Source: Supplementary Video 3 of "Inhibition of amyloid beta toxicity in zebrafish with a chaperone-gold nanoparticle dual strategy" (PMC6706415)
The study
The authors inject human amyloid beta 42 peptide (Aβ) into the cerebroventricular space of 5-day-old wild-type (AB) zebrafish larvae, and test casein-coated gold nanoparticles given through the heart. Behaviour is followed over the next days.

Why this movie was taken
Videos 1-3 are cited together for the larval behaviour checks made when setting up the Aβ model. Larvae in a 96-well plate were given gentle taps, about one per second, and their response and swimming position were scored. The frames show one larva in one well, in ordinary colour light without fluorescence; the large "A" is moulded on the plate. The caption gives only the video number, so it is unsure whether this larva was injected with Aβ (tested range 0.07-1200 fM per larva) or is a control, and whether taps are given in this clip. No clock or scale bar is visible; frame interval and age at filming are not stated.

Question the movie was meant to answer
How does the larva move and hold its body in the well, and does it react if the plate is tapped?

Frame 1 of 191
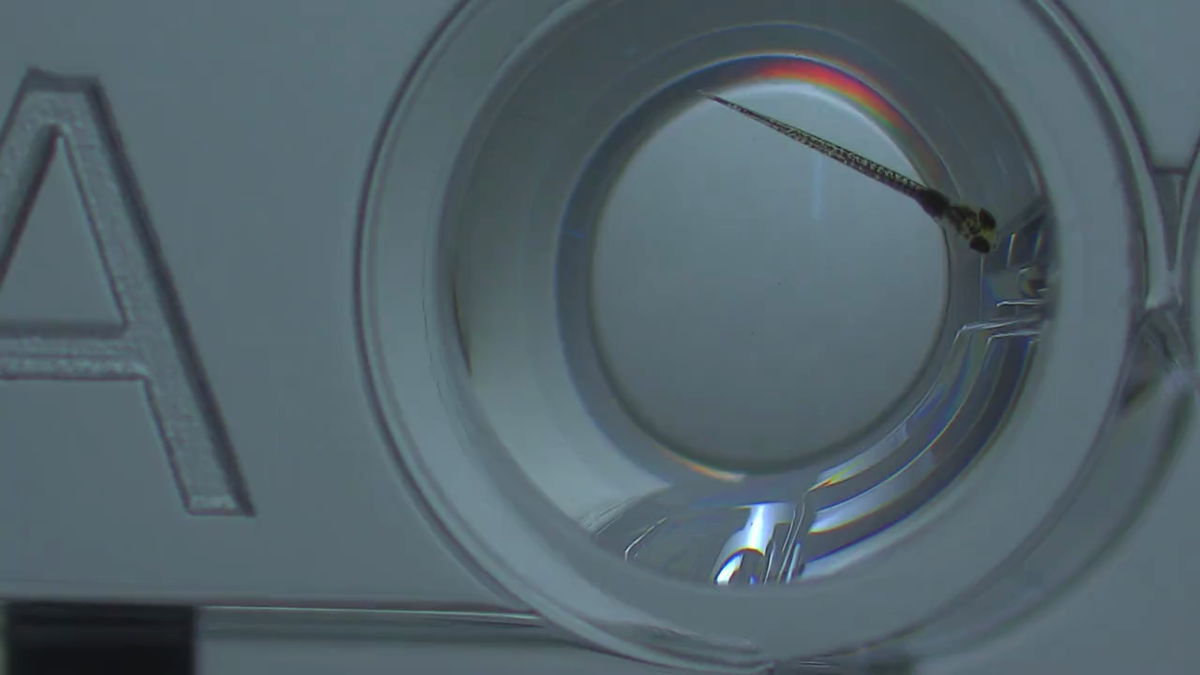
The system is the sensorimotor circuit of a young zebrafish larva, from sensing a jolt to bending the trunk. In wild-type larvae, hair cells of the inner ear and lateral line detect taps and water movement. Hindbrain reticulospinal neurons, including the paired Mauthner cells, then drive spinal motor neurons, and the muscle blocks on one side contract in a fast C-shaped bend followed by swimming. Between bouts the larva rests, while vestibular reflexes and the inflated swim bladder help keep it upright. Aβ injected into the brain ventricles could disturb this chain in the brain, so the test asks whether the larva moves, how it holds itself and whether a tap triggers escape; this animal's treatment is unknown.

Here the larva lies with its head at the well wall and its slender tail pointing back across the well. The trunk is almost straight, so no strong one-sided contraction is under way. Both dark, pigmented eyes show on either side of the head, which fits a roughly upright posture rather than lying on its side. Melanophores speckle the trunk and tail. This posture fits ordinary rest between bouts, and wall-hugging is common in healthy larvae, but one frame cannot separate rest from reduced responsiveness.

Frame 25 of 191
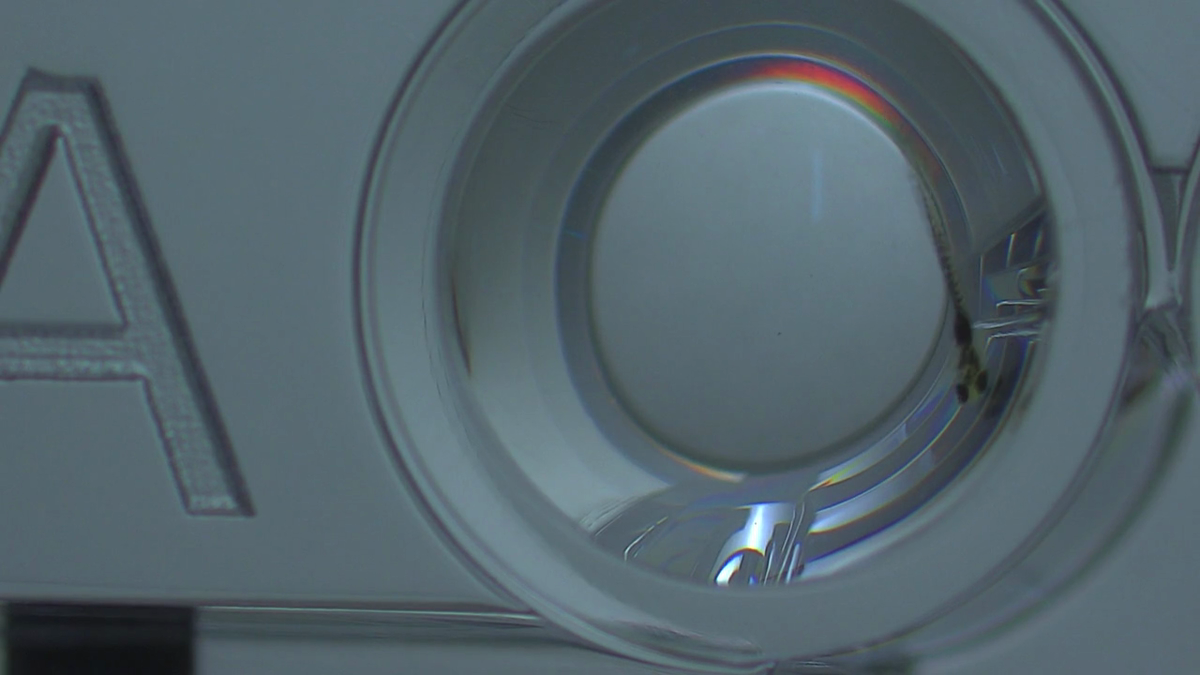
The larva swims in short bouts separated by rest, so its spinal circuits and trunk muscle can drive forward movement; the pause in the first note was not immobility. After holding still, it turns about 40 degrees and moves head-first along the wall, its tail blurred by motion. It then rests almost straight before a second bout, in which the tail blurs again while the head stays sharper and advances less. Faster motion toward the tail fits undulation, probably produced by left and right muscle blocks contracting alternately under spinal rhythm-generating circuits, with hindbrain commands starting each bout and steering the turn.

Both eyes stay visible on either side of the head during the rest and the second bout, so balance appears intact. No deep C-bend is seen, but one lasts only milliseconds and could be missed. The plate is still when the first bout starts, so that bout looks spontaneous. Just before the second it shifts by about 0.2% of a body length, so a very weak tap or a touch of the bench is possible. Neither bout reveals whether Aβ was injected.

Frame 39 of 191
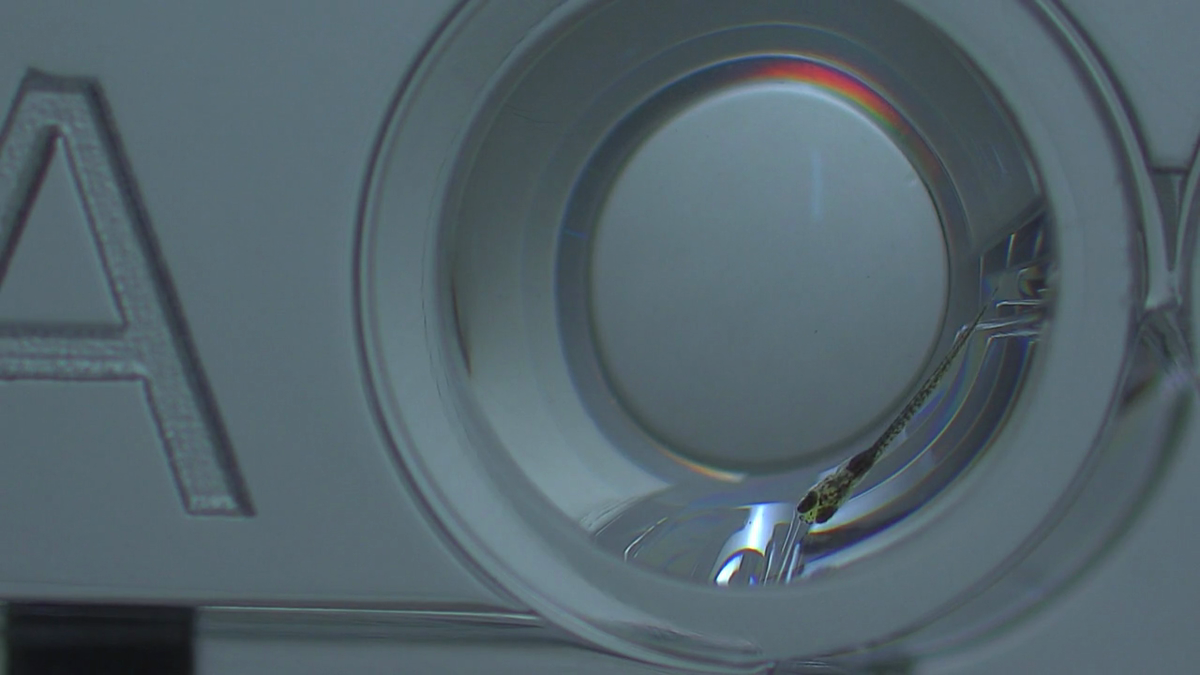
The larva's motor system switches from rest to a third bout and back again. The second bout ends with little forward progress: the tail comes to rest straight and the head barely moves, then the animal holds still. In the third, head and trunk blur together as the whole body is propelled forward. The larva ends about three-quarters of a body length further along the wall, its heading turned by about 55 degrees to follow the curve. Hindbrain steering neurons probably biased the tail beats to one side, with touch or flow at the wall possibly helping.

It then stops almost at once with the body straight, as expected when motor drive ends, because water drag quickly brakes so small an animal. Both eyes remain visible but look closer together, so a slight roll is possible, though oblique viewing through the well wall could also cause this. The well shows no clear jolt and no C-bend is resolved, so a spontaneous bout and a tap response remain indistinguishable.

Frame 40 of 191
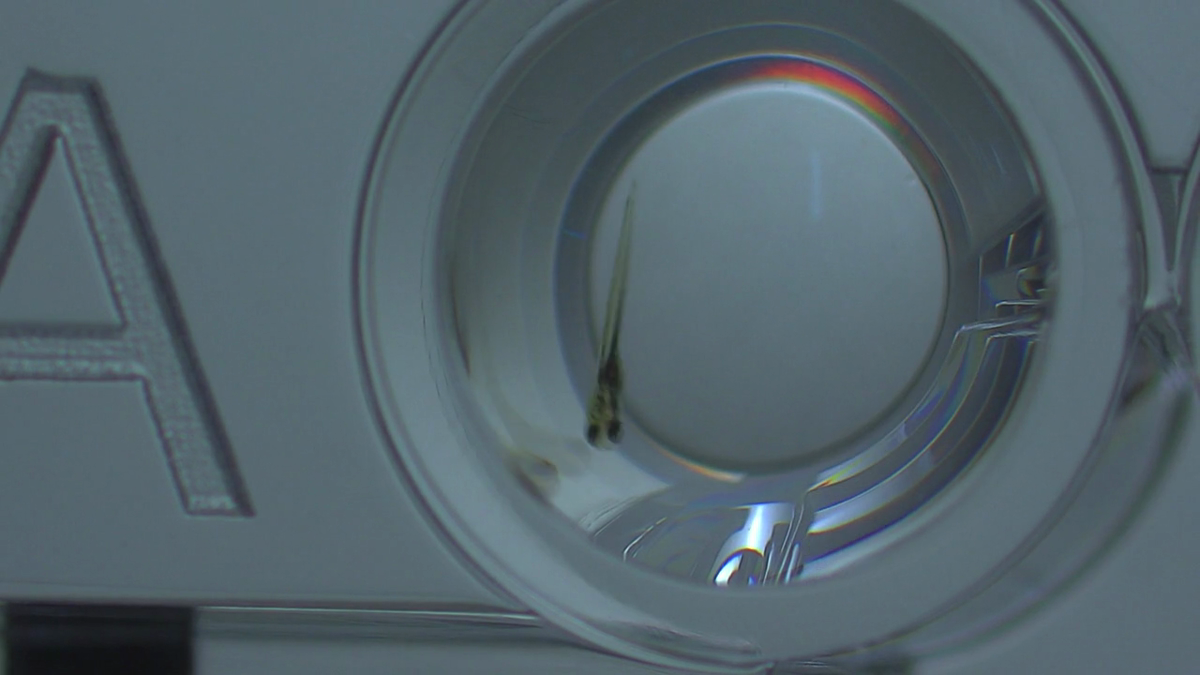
The larva has relocated across the well and is again nearly straight, but the swimming that took it there is not resolved. The middle of its body has shifted by about one body length in a single frame step, mostly sideways, while its heading has changed by only about 35 degrees. A larva cannot slide sideways with a straight body, so one or more turns and a forward swim must have happened unseen. A C-start with burst swimming is possible, but reaching this position with this heading would need a turn out and most of a turn back. Skipped time or an edit in the clip is therefore at least as likely, and no speed or latency can be read from the step.

Both eyes now sit evenly on either side of the head, so the larva is close to upright and any earlier roll did not persist. The softer outline of its head and tail suggests a different depth or some residual motion. The plate does not smear, but the letter and well have shifted together by about 0.3% of a body length, the largest plate movement so far. A weak tap inside this step is therefore possible, as is a bump or an edit.

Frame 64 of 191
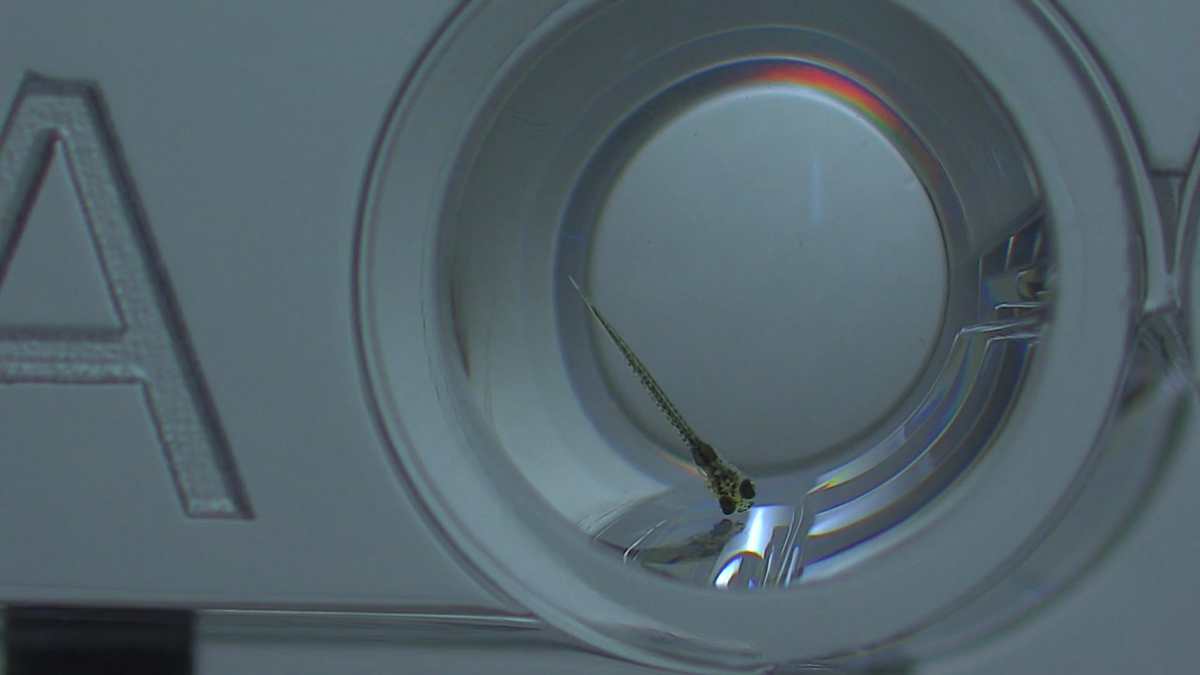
The larva makes another short bout that ends in rest, so its motor circuits again start, steer and stop movement cleanly. It first sharpens into a straight, still posture after a slight forward shift. The softness in the last note was therefore probably residual motion at the end of a swim, which makes an unresolved real bout more plausible without excluding an edit.

Head, trunk and tail then blur together, and the animal comes to rest about half a body length ahead, turned roughly 40 degrees to follow the wall. Stronger tail bending to one side, set by hindbrain steering neurons, probably produced the turn.

The plate is motionless when this bout starts and no C-bend is resolved, so a spontaneous routine turn fits best. The larva then holds nearly still through the rest of the interval, head close to the wall, straight and with both eyes visible, so there is no sustained bend or marked roll. During this rest the plate image shifts slightly and then creeps by about 1% of a body length in all, and the larva stays put. So weak a movement, which may be the camera's, probably falls below the escape threshold and is not a failed response.

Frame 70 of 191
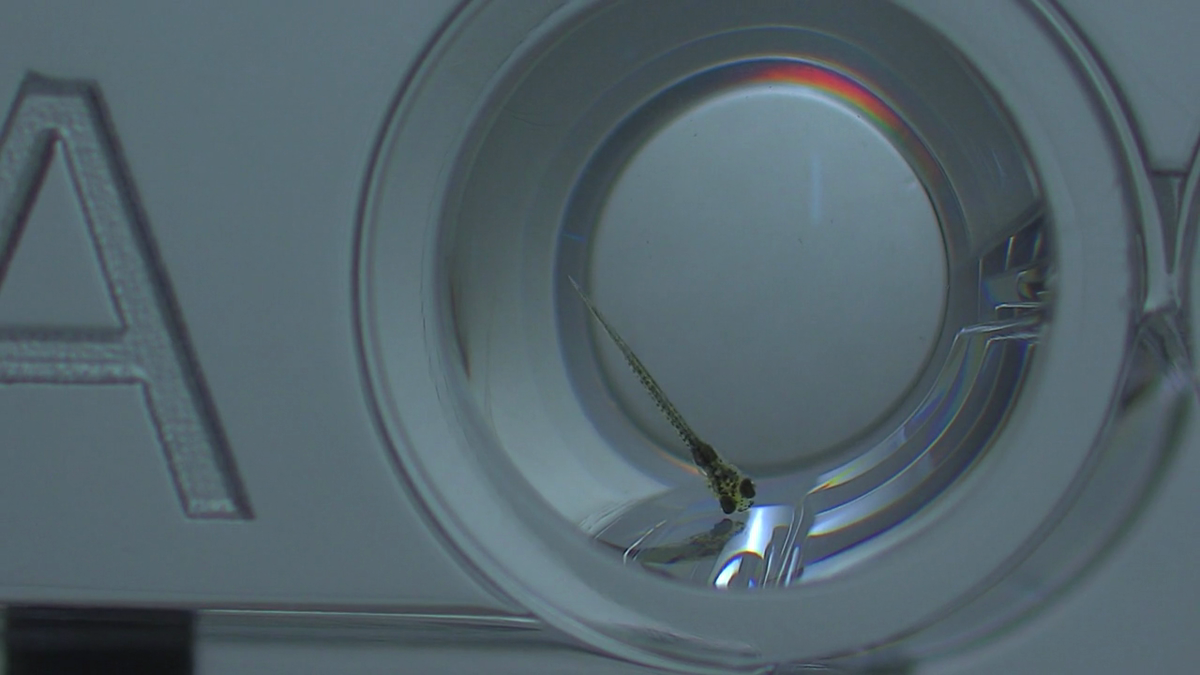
The larva stays at rest between bouts, its head still beside the wall. Head and trunk hold position, the body stays almost straight and both eyes remain visible on either side of the head, so no propulsive swimming or marked roll occurs. The hindbrain and spinal circuits that drove the earlier bouts are probably below the threshold for starting another, while low-level postural control and buoyancy may hold the body steady without visible tail beats.

At the end the tail looks slightly softer toward its tip, with the head unchanged. This could be the first small movement of a new bout, but it is too slight to count as one. The plate shows no clear jolt, so this stillness cannot be scored as a failure to respond to a tap. After repeated bouts, a pause this brief is ordinary for a larva and gives no sign of paralysis or of an Aβ effect.

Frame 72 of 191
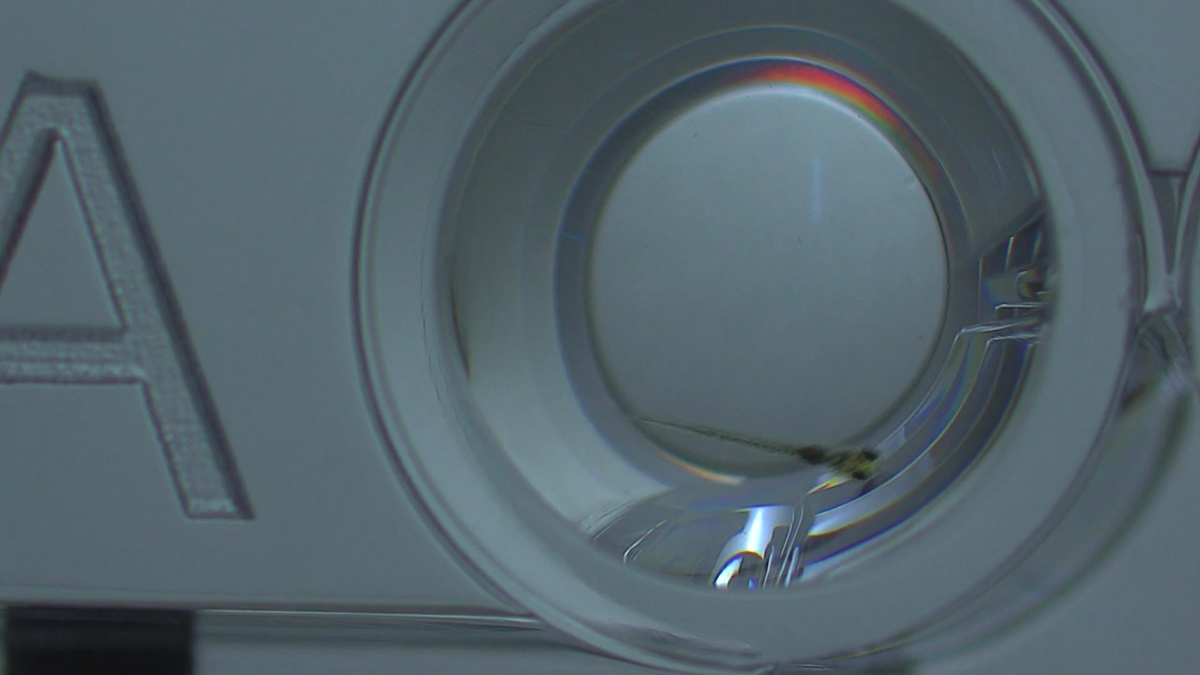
The larva breaks its rest with a vigorous turning bout, so the pause was ordinary quiescence and its motor circuits could be recruited abruptly. Within two frame steps it turns about 40 degrees from facing the wall to running along it, and its head ends about half a body length away. Midway, head, trunk and tail smear almost beyond recognition, so the whole body is moving within one exposure. A strong one-sided trunk contraction followed by tail beats probably produced this, driven by hindbrain turning or escape neurons. The slight tail softness noted last time may have been the bout's onset.

The body is nearly straight again, but head and tail remain soft, which fits residual movement. Both eyes are still visible on either side of the head, so there is no marked roll. A tap-evoked C-start is possible, but no C-bend is resolved and the plate shows no jolt; a spontaneous turn, perhaps prompted by the wall, fits too.

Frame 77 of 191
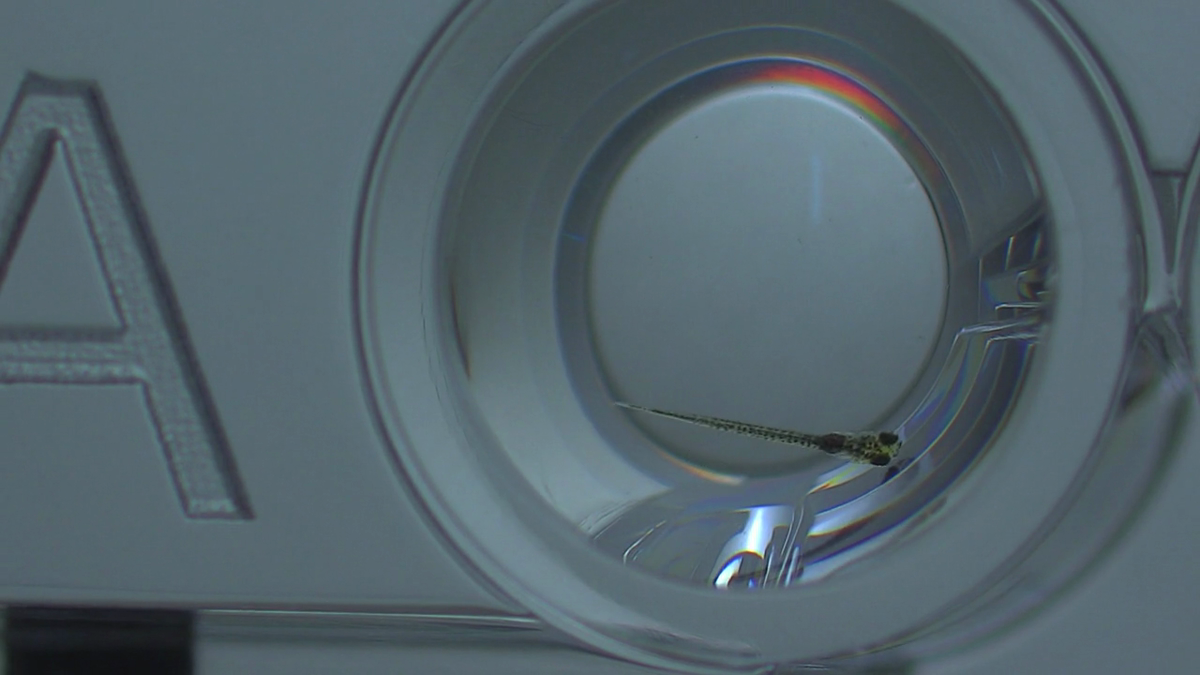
The larva's vigorous turning bout ends and the animal returns to rest, so its motor circuits again shut down cleanly after strong drive. Over the first two frame steps the head drifts slightly forward and the outline sharpens; the larva then holds still, head beside the wall. This supports the earlier reading of residual movement. Spinal drive had probably largely ceased, leaving a short glide that drag soon stopped.

The body also looks longer once settled, with the fine tail tip now distinct. Motion blur may have hidden the tip, but the larva may also have been pitched slightly and then levelled, a correction that vestibular reflexes and swim-bladder buoyancy would support. Both eyes now sit evenly on either side of the head and the trunk is straight, so the animal regains or keeps an upright posture after a hard turn. No plate jolt is visible, so this stillness does not test tap responsiveness.

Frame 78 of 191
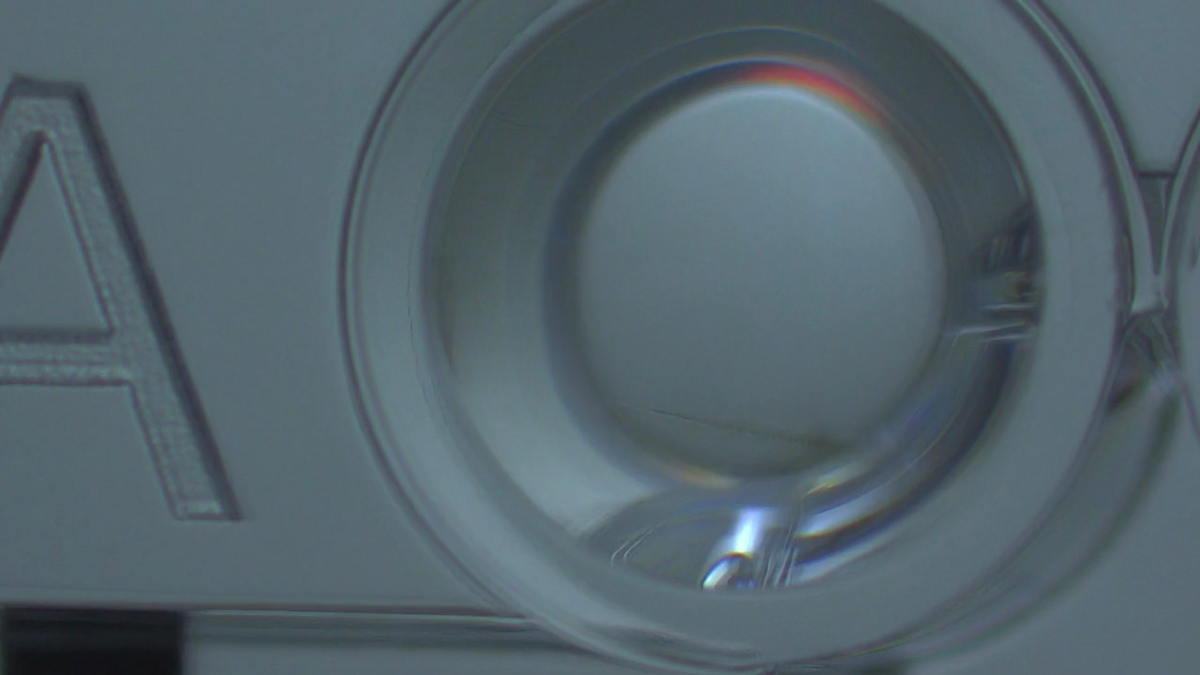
The plate now receives its first clear jolt, giving the larva's mechanosensory escape circuit a strong stimulus. The moulded letter and the well both shift within one frame step, and the well interior smears. In zebrafish larvae, such a tap excites inner-ear and lateral-line hair cells, and Mauthner and related reticulospinal neurons can start a C-start within several milliseconds, easily inside one video exposure.

The resting larva almost disappears: the dark eyes and pigmented head dissolve into a faint smudge, and only a thin trace remains along the former tail line, shifted toward the head while the plate moves the opposite way. The head fades more than the nearby well edges blur, so the larva probably moves relative to the well, as in an escape. Passive carriage by sloshing water, and distortion through a disturbed water surface, could contribute. No C-bend is resolved, so an active response is likely but unproven until its new position and heading appear.

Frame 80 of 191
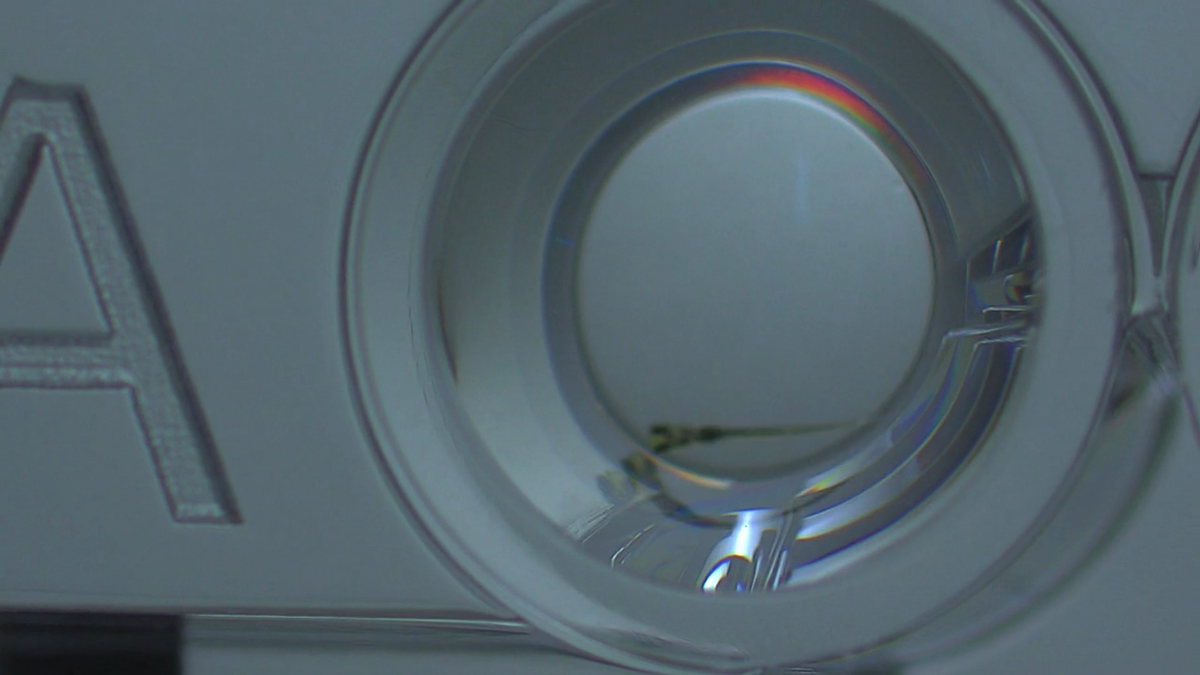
The larva answers the jolt by almost reversing direction, strong evidence that its mechanosensory and motor circuits are working. Its head, previously at the opposite end of the tail trace, now lies near where the tail tip had been, a heading change of about 165 degrees within two frame steps. Midway the animal is a short, dark smear against the wall, which fits a tightly bent or fast-turning body. Sloshing water might carry a larva but is unlikely to flip it end for end and leave it straight. In Supplementary Video 1 of the same study, a jolt of similar size relative to the body moved a larva with its well and left its posture unchanged, so the passive explanation is now weaker.

In wild-type larvae, a Mauthner-type C-start contracts one side of the trunk to produce such large turns; that is probable here, although the C-shape itself is not resolved. The straight body and both visible eyes suggest recovered posture (the second outline beside the wall is a refracted image). The larva stays soft while marks on the well wall are sharp again, so the escape may also have changed its depth. One response gives neither latency nor reliability, and cannot reveal Aβ treatment.

